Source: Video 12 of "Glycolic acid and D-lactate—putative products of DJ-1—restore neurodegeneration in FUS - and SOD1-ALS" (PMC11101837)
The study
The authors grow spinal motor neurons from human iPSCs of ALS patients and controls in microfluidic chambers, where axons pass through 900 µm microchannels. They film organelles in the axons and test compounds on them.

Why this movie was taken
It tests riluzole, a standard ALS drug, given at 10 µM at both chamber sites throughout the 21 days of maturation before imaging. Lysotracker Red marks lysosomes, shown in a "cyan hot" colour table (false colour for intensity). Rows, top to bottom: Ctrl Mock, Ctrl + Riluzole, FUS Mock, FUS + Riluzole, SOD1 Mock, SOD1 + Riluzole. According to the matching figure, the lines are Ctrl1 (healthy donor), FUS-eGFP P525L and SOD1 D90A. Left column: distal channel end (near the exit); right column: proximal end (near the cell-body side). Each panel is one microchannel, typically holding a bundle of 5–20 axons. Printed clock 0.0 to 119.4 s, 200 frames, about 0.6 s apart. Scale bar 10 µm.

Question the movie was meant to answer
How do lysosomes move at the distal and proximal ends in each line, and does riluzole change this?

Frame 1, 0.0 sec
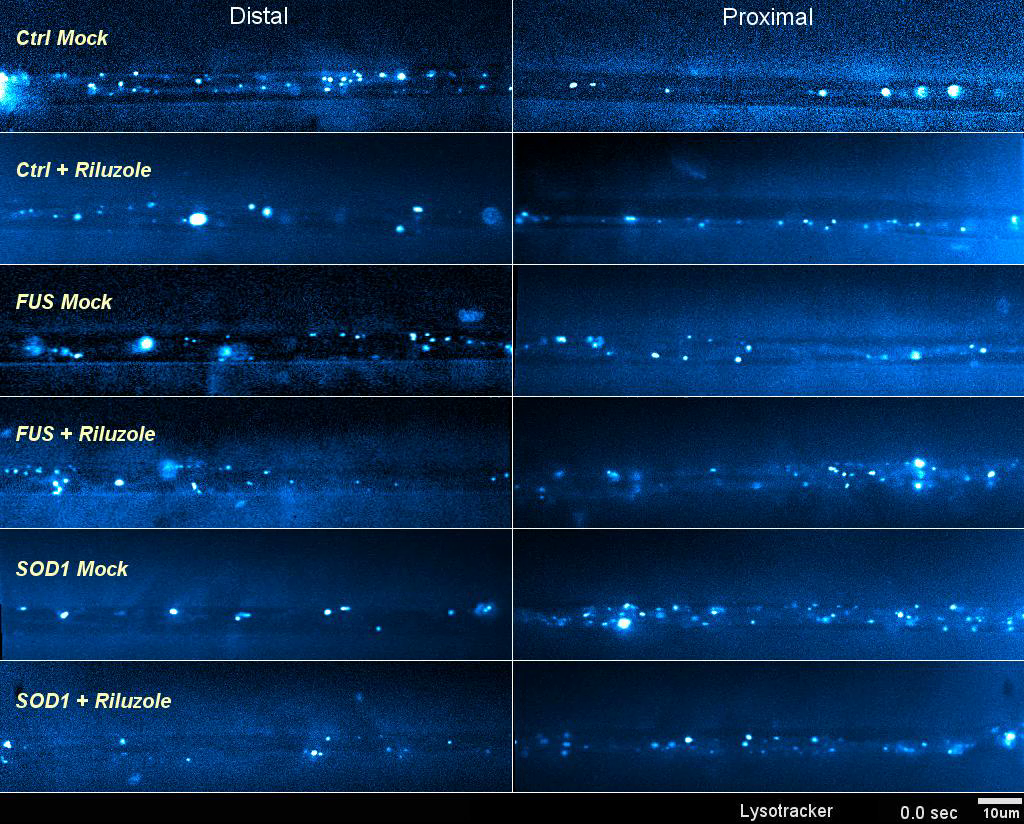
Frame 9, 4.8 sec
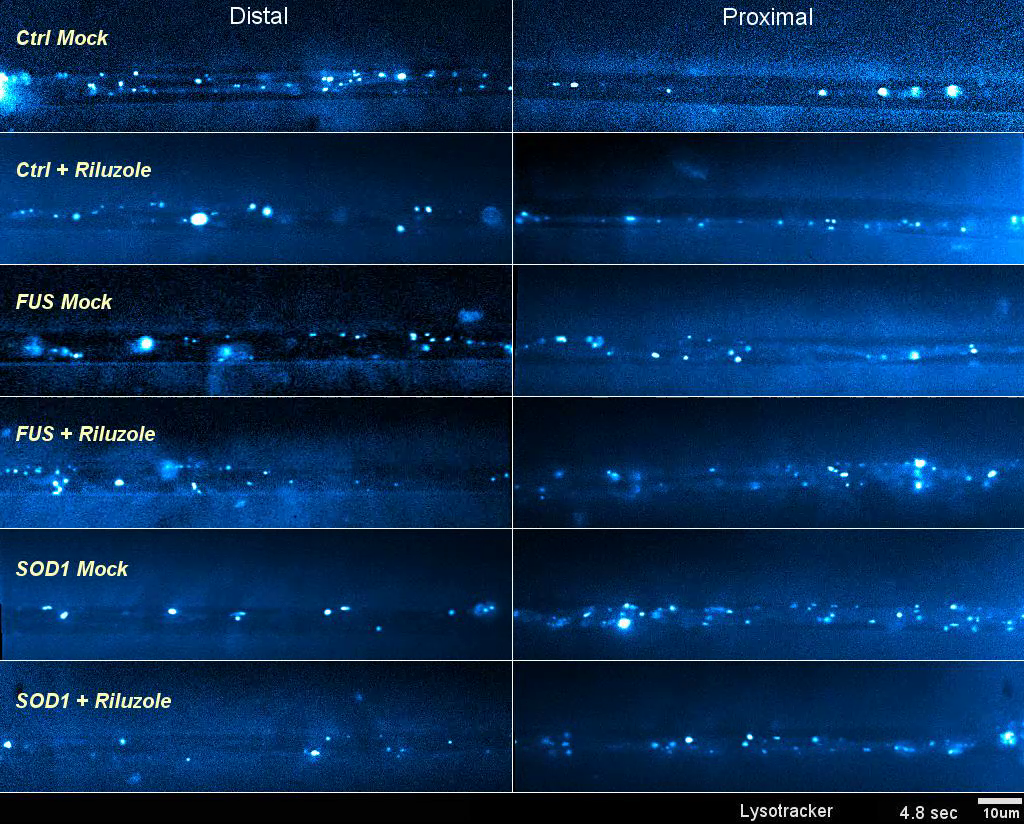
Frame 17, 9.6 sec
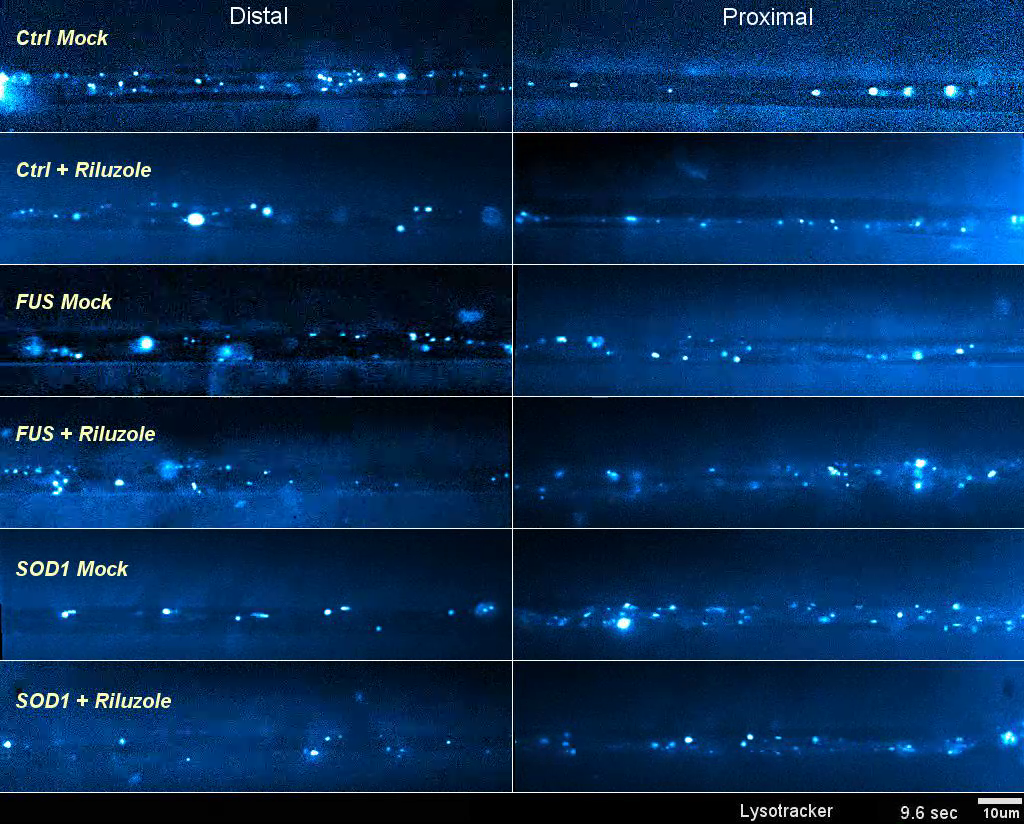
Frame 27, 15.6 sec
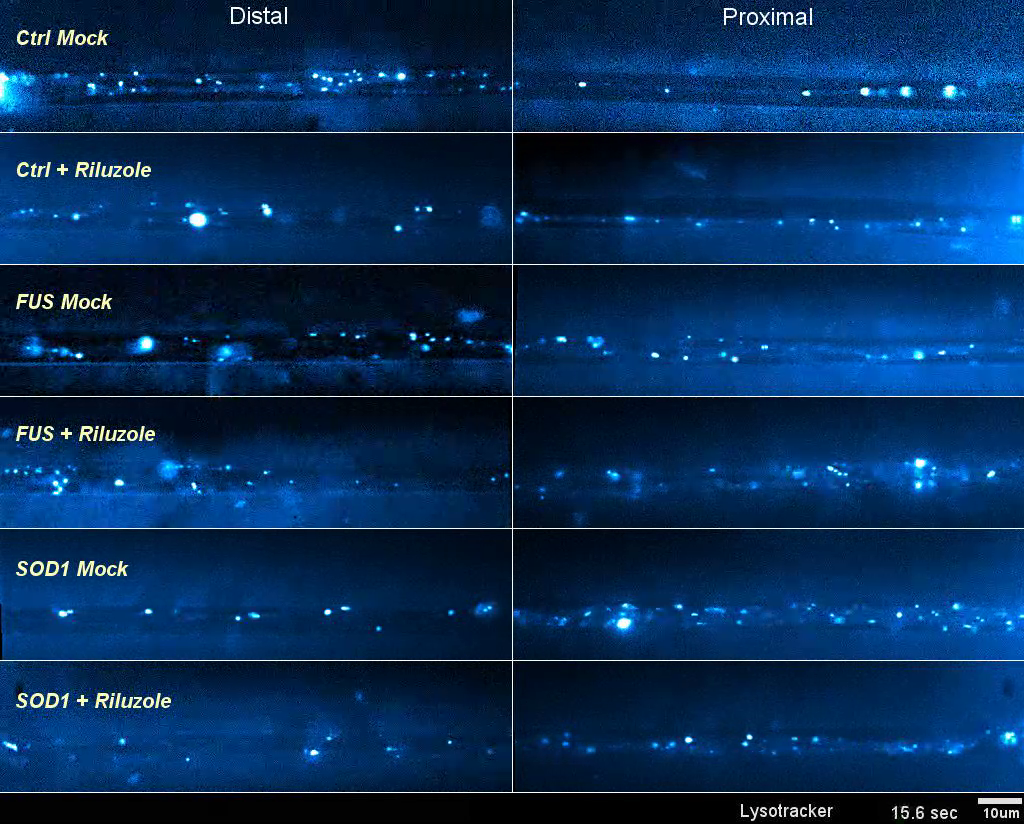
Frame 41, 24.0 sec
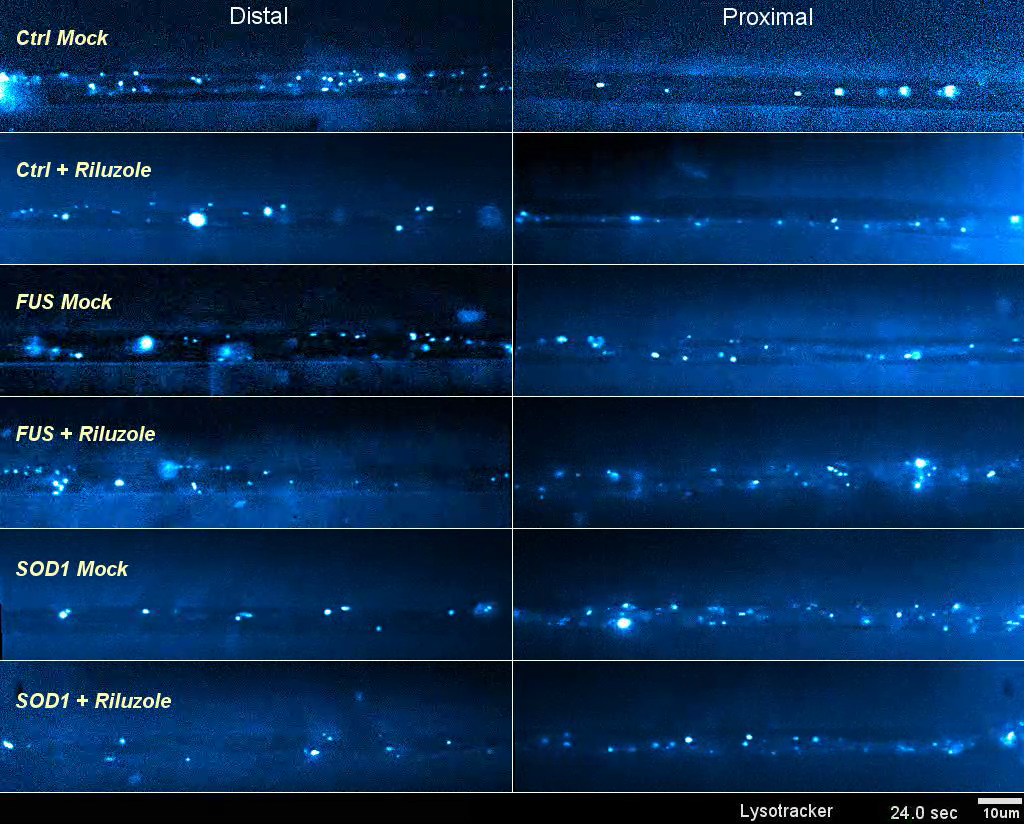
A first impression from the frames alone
Successive large lysosomes stop at the same places, as if the axon has reusable parking sites. Seen: the leading large lysosome rests for about 7 s and then leaves outward. The next one starts about 14 µm behind it, moves up between about 7 and 34 s, and parks within about 1 µm of the spot the first vacated. It stays there to the end. The third creeps and steps outward by about 8 µm over the movie and ends almost exactly where the second began. A dim, blurred body becomes visible near that second site once the second lysosome leaves, and it stays until the third reaches it. The largest body behind them keeps its position, so stage drift is excluded. The small fast runner also overlaps the occupant of the first site before going on (notes, 45-53 s). Positions were read by eye from the contact sheets. Inference: stops may be set by local features such as microtubule ends, tethering patches, ER or mitochondrial contacts, or a narrowing, rather than by random motor detachment. Two coincidences in one channel could be chance.

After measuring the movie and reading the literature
Lysosomes stop where earlier ones had been
In one human motor-axon channel, two large lysosomes came to rest within about 1 µm of spots that the lysosomes ahead had left, but across 38 filmed panels such repeat stops are not clearly commoner than chance.

What caused these stops cannot be tested here: nothing in the channel marks microtubule ends, ER, mitochondria or axon width. What can be tested is where the lysosomes stopped and whether such repeats are common.

A file of large acidic bodies lies toward the cell-body side of one control axon bundle. Tracking confirms the reported geometry. The leading lysosome leaves x = 822 at about 7 s. The second travels 14 µm outward and parks 0.8 µm from that place by 34 s, staying to the end. The third steps and creeps outward, ending 0.2 µm from the second's starting point. Thus 2 of 8 stops by three large lysosomes reuse a vacated place. Channel walls move no more than 0.1 pixel, which excludes stage drift; the largest body, offered as the reference, itself creeps about 1.5 µm and spreads late.

A dim body is present at the second site while it is empty. Another lies near x = 903, where the third lysosome waited about 50 s; it is seen before arrival and, fainter, after departure. The first site shows nothing above baseline while empty, and two other dim spots gather no long stops. One small fast lysosome crosses all three places without a visible stop. A total blockage is unlikely; a feature that catches only large bodies, or that lies on another track of the bundle, remains possible.

Is this more than coincidence? In 38 panels of four movies I asked how often a lysosome stops within 0.9 µm of an empty place that another, moving the same way, had left. There were 43 cases against 34.5 expected, the ratio interval spanning one, and 34 against 30.4 on a rerun. Planting reuse in 3% of eligible stops raised hits from 34 to 50, so frequent reuse would have shown. Not everything fits chance. Stops of 6 s or more show 18 against 10.3 (interval 1.02-2.54), the main movie alone 12 against 6.5, and a looser test was above chance, although identity swaps and crowding can inflate it. For the three large lysosomes, p runs from 0.05 to 0.22, in a test framed after seeing the event. A size-specific rule was not tested.

The figure of this experiment projects the channel over time and plots displacement and speed, not stop positions; text and review history passages read add none. Repeated pausing at fixed places is known for worm synaptic vesicle precursors, and stationary cargo is known to stall others. The event is real, one suggestive case in one panel; these movies neither establish nor exclude reusable parking sites.

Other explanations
1. Fixed local features (microtubule ends, tethers, swellings, stationary organelles) set the stops in this axon: about 35%. For: offsets of 0.2-0.8 µm; dim bodies at 882 and 903; the 6 s excess; precedent at microtubule ends. Against: nothing visible at 822-826 while vacant; dim spots at 810 and 843 gather no long stop; a small runner passes all three sites; no clear pooled excess at 4 s. A feature catching only large bodies is not excluded.
2. Queueing behind the body ahead: about 10%. For: bodies move in file. Against: L2 parks when L1 is about 11 µm ahead and L3 ends about 14 µm behind L2, so direct contact is excluded at those two stops.
3. Stage drift or repeated frames: excluded.
4. Different axons overlapping in projection: not excluded; the channel holds a bundle.

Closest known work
Nearest opened: PMC7873188 (Gramlich 2021, passages read). Synaptic vesicle precursors in C. elegans motor axons repeatedly pause at the same axial places, taken as microtubule ends; at least 10 traversals and 5 pauses per site are required, and sites with stalled vesicles are excluded as ambiguous. Same: successive cargos stop at one place while others pass. Differs: small worm vesicles, many events per site. Left as new: the cargo and cell type (large lysosomes, human motor axon), with one repeat at each of two sites.
PMC6823667 (crowding review, passages read): stationary cargo and actin-rich regions locally stall moving cargo; fits the dim bodies.
PMC6333918 (abstract in search, a check, not opened): RNA-bearing late endosomes often pause on mitochondria in axons.
Che 2016, PMC4695265 (title seen in a reference list; not in the collection): cargos slow when crossing stationary organelles.
My searches returned no paper showing serial reuse of stop sites by large lysosomes in human motor axons.

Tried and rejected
A first automated test that allowed occupied sites and either direction gave 193 hits vs 166 (p = 0.012; at 6 s, p = 0.005). It is open to identity swaps at stationary bodies and to local crowding, and treats stops as independent. Requiring empty sites and resampling panels gave no clear excess at 4 s, in follower direction (43 vs 34.5), any direction (81 vs 65.3, CI 0.89-1.64) or with a 1.5 µm tolerance (69 vs 58.7, CI 0.86-1.52), but a borderline one at 6 s. The strict test itself is imperfect: L3's slow arrival at the dim second site is not among its longer-stop hits in this panel (1 hit). Checks failed on code errors and a check returned nothing. V11 was opened to look for mitochondria at the stop sites; its Ctrl Mock panel could not be shown to be the same field, so it was not used. An earlier version of this report said 36 panels; 38 were tracked.

